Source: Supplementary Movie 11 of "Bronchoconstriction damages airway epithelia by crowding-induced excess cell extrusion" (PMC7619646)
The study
The authors use living lung slices from mice, live mice and human asthma tissue to ask how the mechanical narrowing of airways affects the epithelium that lines them. Some mice are first immune-primed with an allergen such as house dust mite (HDM). Methacholine (MCH), a drug that makes airway smooth muscle contract, is used as the challenge.

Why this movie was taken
It belongs to the live imaging of mucus in airways. It is a cropped inset of one bronchiole in an ex vivo lung slice from a three-week HDM-primed mouse, pre-treated with 10 µg/ml wheat germ agglutinin-350 (WGA, blue) to label mucus, then imaged with 0.5 g/ml MCH for 15 min. No inhibitor is mentioned for this movie. The grey image appears to be transmitted light. Single panel; printed clock (min:sec) runs from 00:00 to 15:00 over 61 frames, about 15 s apart if evenly spaced. The scale bar has no stated length.

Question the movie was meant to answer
What happens, if anything, to the WGA-labelled mucus in the airway during MCH treatment, where and when?

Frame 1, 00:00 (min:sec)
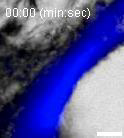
This is the wall of a bronchiole in a living mouse lung slice. The open lumen is probably the clear, evenly bright space, with connective tissue and alveolar parenchyma on the opposite side. Between them lies the epithelium, a sheet of ciliated and secretory cells, wrapped by a thin layer of airway smooth muscle. Secretory cells store mucins in apical granules and release them by exocytosis; cilia then move the mucus along. In other work, repeated allergen exposure such as HDM pushes club cells toward a mucin-rich, goblet-like state, so this primed epithelium probably carries a large store.

WGA binds sialic acid and N-acetylglucosamine, which are abundant on mucins but also present on the cell-surface glycocalyx. Methacholine activates muscarinic receptors, chiefly M3 on smooth muscle, and the contracting muscle should squeeze the epithelium inward. The test is whether mucus then leaves the wall, through compression, muscarinic stimulation of secretion, or both.

At the start, the airway is open and its luminal edge is smoothly curved, without obvious folds. WGA-labelled material forms a continuous band along the wall, strongest toward the lumen and fading toward the outer tissue, while the lumen has no visible label. The mucus therefore appears wall-associated, although blur prevents separating intracellular stores from a surface coat.

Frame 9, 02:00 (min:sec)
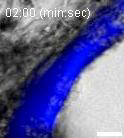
The airway has not visibly constricted here in the first two minutes, but its WGA-labelled mucus layer is already starting to thin. Total label in the wall falls by about a fifth, mainly on the outer, tissue-facing side, while the apical side stays bright. The wall shifts away from the lumen together with the adjacent tissue, and the epithelium remains a smooth curve without folds. This is opposite to the inward squeeze expected from local muscle shortening. Slice movement or uneven contraction elsewhere around the ring could explain it; methacholine may also still be reaching the muscle.

Pale granular patches spread within the band, first toward its ends and then, after about 01:15, along the luminal side. They are probably the texture of the cells showing through where the label covering them weakens. The tissue also sharpens slightly, so a focus change may contribute to this early loss, and no label is detectable in the lumen. Release is therefore possible but not yet shown. Small unlabelled refractile structures appear at the luminal edge by 00:45, close to where the patches later form; they could be cilia, a surface bleb, extruded material or the first poorly labelled secretion.

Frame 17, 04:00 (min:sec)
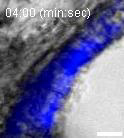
The epithelium is losing WGA-labelled mucus from its wall, and unlabelled material is gathering on its surface beside the stretch that pales most clearly. By 04:00 about 60% of the starting label remains. From about 02:15, refractile material builds up against the luminal edge below the brightest mucus patch, extending along the wall by 04:00. Its persistence and growth make beating cilia alone a poor explanation. Mucus being discharged would explain both the paling wall and the material next to it, but swollen apical blebs or loosening cells remain possible, and no labelled material is seen crossing. WGA crosses intact membranes poorly, so freshly released mucin could be dim if little free lectin remains.

The labelled layer meanwhile breaks into patches. One segment stays bright, while its neighbour pales and a thin dark line crosses it from about 02:45, perhaps a cell boundary or early crease. Label also drops on the outer side and toward the upper end. Because neighbouring stretches that began similarly bright now differ, uniform bleaching cannot be the whole cause, although focus may still contribute. The wall continues to shift slightly outward with its tissue, so local constriction is not evident.

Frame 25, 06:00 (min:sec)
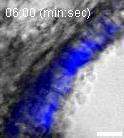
The epithelium is now shedding or ballooning out discrete bodies while its labelled mucus continues to run down. Less than half of the starting WGA signal remains at 06:00. The unlabelled fringe resolves into rounded, refractile structures: one is distinct beside the thin dark line by 04:15, and by 06:00 several project into the lumen, with smaller bumps spreading along the edge next to the bright patch. Their smooth outlines suggest membrane-bound apical blebs or rounded, extruding cells, although clumps of swelling mucus are possible. They are roughly a third as wide as the wall is thick, which fits blebs or small rounded cells, but I cannot see one detach or identify a nucleus. Mechanical crowding could drive extrusion, yet this stretch still shows no clear inward constriction.

The brightest mucus patch holds its label almost fully, whereas the stretch by the dark line, the outer side and the upper end all lose more. The tissue stays in similar focus over this interval, so uneven discharge of mucus is a reasonable explanation, with some bleaching added. No labelled plume appears in the lumen, so the label's destination is not shown. The dark line persists, so it is probably a real boundary or crease.

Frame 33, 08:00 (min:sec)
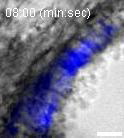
The epithelium keeps losing WGA-labelled mucus from its wall while unlabelled material extends further into the airway. About a third of the starting label remains at 08:00. The stretch between the two brighter patches loses a further third in these two minutes, whereas the brightest patch fades only slightly. The rounded bodies become a broader, more crowded fringe, which by about 07:15 also extends along the edge beside and above that patch. More of the surface is therefore involved, including the upper end, where label had already thinned.

The most distinct body, near the dark line, drifts only slightly over two minutes and loses its crisp outline, through either a focus change or breakdown. In submerged mouse trachea, cilia carry particles at about 40 µm per second (PMC2654158). These bodies linger, so they are probably tethered to cells or held in a viscous, poorly labelled gel, unless local ciliary flow is weak. Smaller fragments among them make extruded cells or blebs mixed with secretion plausible.

Beside the dark line, the apical margin loses label and darkens, through discharge of mucus or local cell damage. The wall still does not move clearly inward.

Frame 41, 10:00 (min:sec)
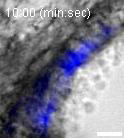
The epithelium now has rounded bodies standing clear of its surface, which strengthens the case for shedding, while WGA-labelled mucus keeps draining from most of its wall. About a quarter of the starting label remains at 10:00. The stretch between the brighter patches and the upper end lose roughly a third of what they had at 08:00, but the brightest patch only about a tenth.

Beside that patch, one body joined to the apical edge at 08:00 draws out, rounds up and has a visible gap behind it by about 08:45. A hidden tether, or the wall's slight outward shift, could contribute to that gap. More spheres, of differing size, become distinct by 10:00, and the edge behind them looks smoother.

The body facing the dark line sharpens again and edges further into the lumen, so its earlier blurring was probably focus rather than breakdown. Round, persistent bodies of this kind fit extruded cells or large, swelling apical blebs, but no nucleus is resolved. They carry no detectable WGA, so they cannot be identified as the lost mucus, although dilute or poorly labelled secretion could surround them. They remain near the wall, implying weak local clearance or a retaining gel.

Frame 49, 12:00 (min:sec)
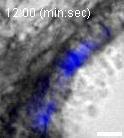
The epithelium's unlabelled surface layer keeps pushing into the airway, while its WGA-labelled mucus shrinks to isolated patches. Less than a fifth of the starting label remains at 12:00, and the stretch between the two brighter patches is now nearly empty. Several bodies drift slowly away from the epithelium together, including the one facing the dark line, and grainy material occupies the space behind them. Beside the bright patch, two bodies come into line by about 11:00 and read as a short column pointing into the lumen by 12:00; a second column forms next to it.

This shared, slow outward movement suggests the bodies are linked by strands or embedded in a swelling gel, with newer material perhaps pushing older material ahead. Together with the emptying wall beside them, that makes secretion mixed with blebs or cells more plausible than isolated extruding cells. One large sphere loses its outline, through focus change or breakdown.

The core of the bright patch fades only a little, though its edges recede. At the upper end, label narrows to an arc around a paler area, perhaps a cell border, as though the neighbouring cells had emptied. No labelled material appears in the lumen, and the wall still does not advance inward.

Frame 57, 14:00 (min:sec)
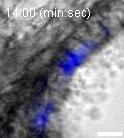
The epithelium is still feeding unlabelled material into the airway at the same slow pace, and its remaining WGA-labelled mucus continues to dwindle, to about an eighth of the starting signal by 14:00. The bodies beside the bright patch edge outward while keeping roughly the same spacing, although the columns become harder to read. The large body facing the dark line also moves slightly further into the lumen and softens, probably by leaving focus. Behind them, small rounded structures form and rearrange at the surface just below the patch, where the edge is now more crowded.

This continued, shared drift supports material held in a loose, poorly labelled gel or by strands, with new material added at the base. Free debris should scatter or be swept away, unless local flow is very weak.

The stretch between the patches loses almost all of its last label. The bright patch dims by about a tenth and narrows, while label nearer the lower end thins on its outer, tissue-facing side. Loss on that side is less directly explained by apical release, so bleaching or focus change may contribute there. Clear local constriction is still absent.

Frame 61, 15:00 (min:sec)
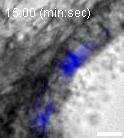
The epithelium ends the recording largely emptied of WGA-labelled mucus, with unlabelled surface material still held in the airway. About 12% of the starting label remains, almost all in two patches; even the brightest has dimmed, though far less than the stretch beside it. Outward drift is weaker near that patch this minute: bodies there barely advance, while the large one facing the dark line fades and slides mostly along the wall. This uneven movement fits a loose gel or strands better than a rigid mass, though weak fluid flow could also cause it. At the base, small rounded structures keep rearranging.

Over 15 minutes, methacholine exposure coincided with progressive, patchy loss of labelled mucus and with bleb-like or secretory material emerging beside the wall, without visible local constriction. Mucus discharge is the simplest explanation that links the two. Released label is not seen in the lumen, so dilution or poor labelling would have to hide it, and bleaching must account for part of the fading. Without a vehicle control, methacholine's role is unproven.

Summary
The bronchiole's secretory cells store mucins and release them apically. Here the epithelium progressively loses WGA-labelled mucus under methacholine while unlabelled material accumulates on its luminal side. At 00:00 label forms a continuous band and the lumen looks clear. Total label falls to about 80% by 02:00, 60% by 04:00, a third by 08:00 and 12% by 15:00. It goes unevenly: the stretch between two bright patches is nearly empty by 12:00, while the upper patch dims only modestly. Refractile material gathers beside that paling stretch by about 02:15, rounded bodies project from the surface by 06:00, and some stand clear of it by 10:00. The front of this material advances slowly and almost steadily, reaching about one and a half scale-bar lengths into the lumen by the end. The wall shifts outward with its tissue, mostly before 04:00, and never clearly advances inward.

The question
The labelled mucus leaves the wall, most plausibly by secretion into the lumen. Loss begins within the first two minutes and continues to the end, most completely between the bright patches, with luminal material building up alongside. A focus shift may add to the earliest loss, but tissue focus is fairly stable afterwards. Stretches that began similarly bright end very differently, so uniform bleaching cannot explain it alone. In the paper's companion movies, an untreated whole airway also loses about 90% of its displayed label, whereas a gadolinium-pretreated airway keeps over half. That supports a regulated, mechanically sensitive loss, but the gadolinium image is saturated, its imaging settings may differ and its lumen does not measurably narrow.

The answer is incomplete: no label is seen crossing into the lumen. Dilution or display limits could hide it, while bleaching or loss of labelled surface coat and cilia could contribute. Without a vehicle control, methacholine's role is unproven. As the chloride salt, the stated dose would be about 2.6 M, so osmotic stress is another possible stimulus.

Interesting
First, neighbouring wall segments differ: one keeps most of its label to 15:00 while the adjacent one empties. Secretory cells may differ in receptor level, mucin type or readiness to release. Confidence is moderate for the difference, low for the cause. Image single cells in 3D with a mucin granule reporter, then stain for MUC5AC and MUC5B.

Second, the luminal bodies drift slowly together and linger, as if held in a gel or by strands. They could be blebs, extruded cells or mucus clumps; similar bodies are marked as extruding cells in the paper's unprimed methacholine movie. Confidence is moderate for cohesion, low for identity. Add nuclear, membrane and viability dyes, keep WGA in the bath, and track beads to measure local flow and viscosity.

Third, label is lost without visible inward movement of this wall. Methacholine induces mucin secretion in mice with allergic mucous metaplasia, and it may act indirectly, with contracting muscle prompting ATP release that triggers exocytosis (PMC3776272), so stress elsewhere in the ring could suffice. Confidence is low, because the crop hides that ring. Image it whole with vehicle and osmotic controls, and compare methacholine with and without a myosin or Rho-kinase inhibitor, a stretch-channel blocker or an ATP scavenger, noting possible effects on secretion itself.

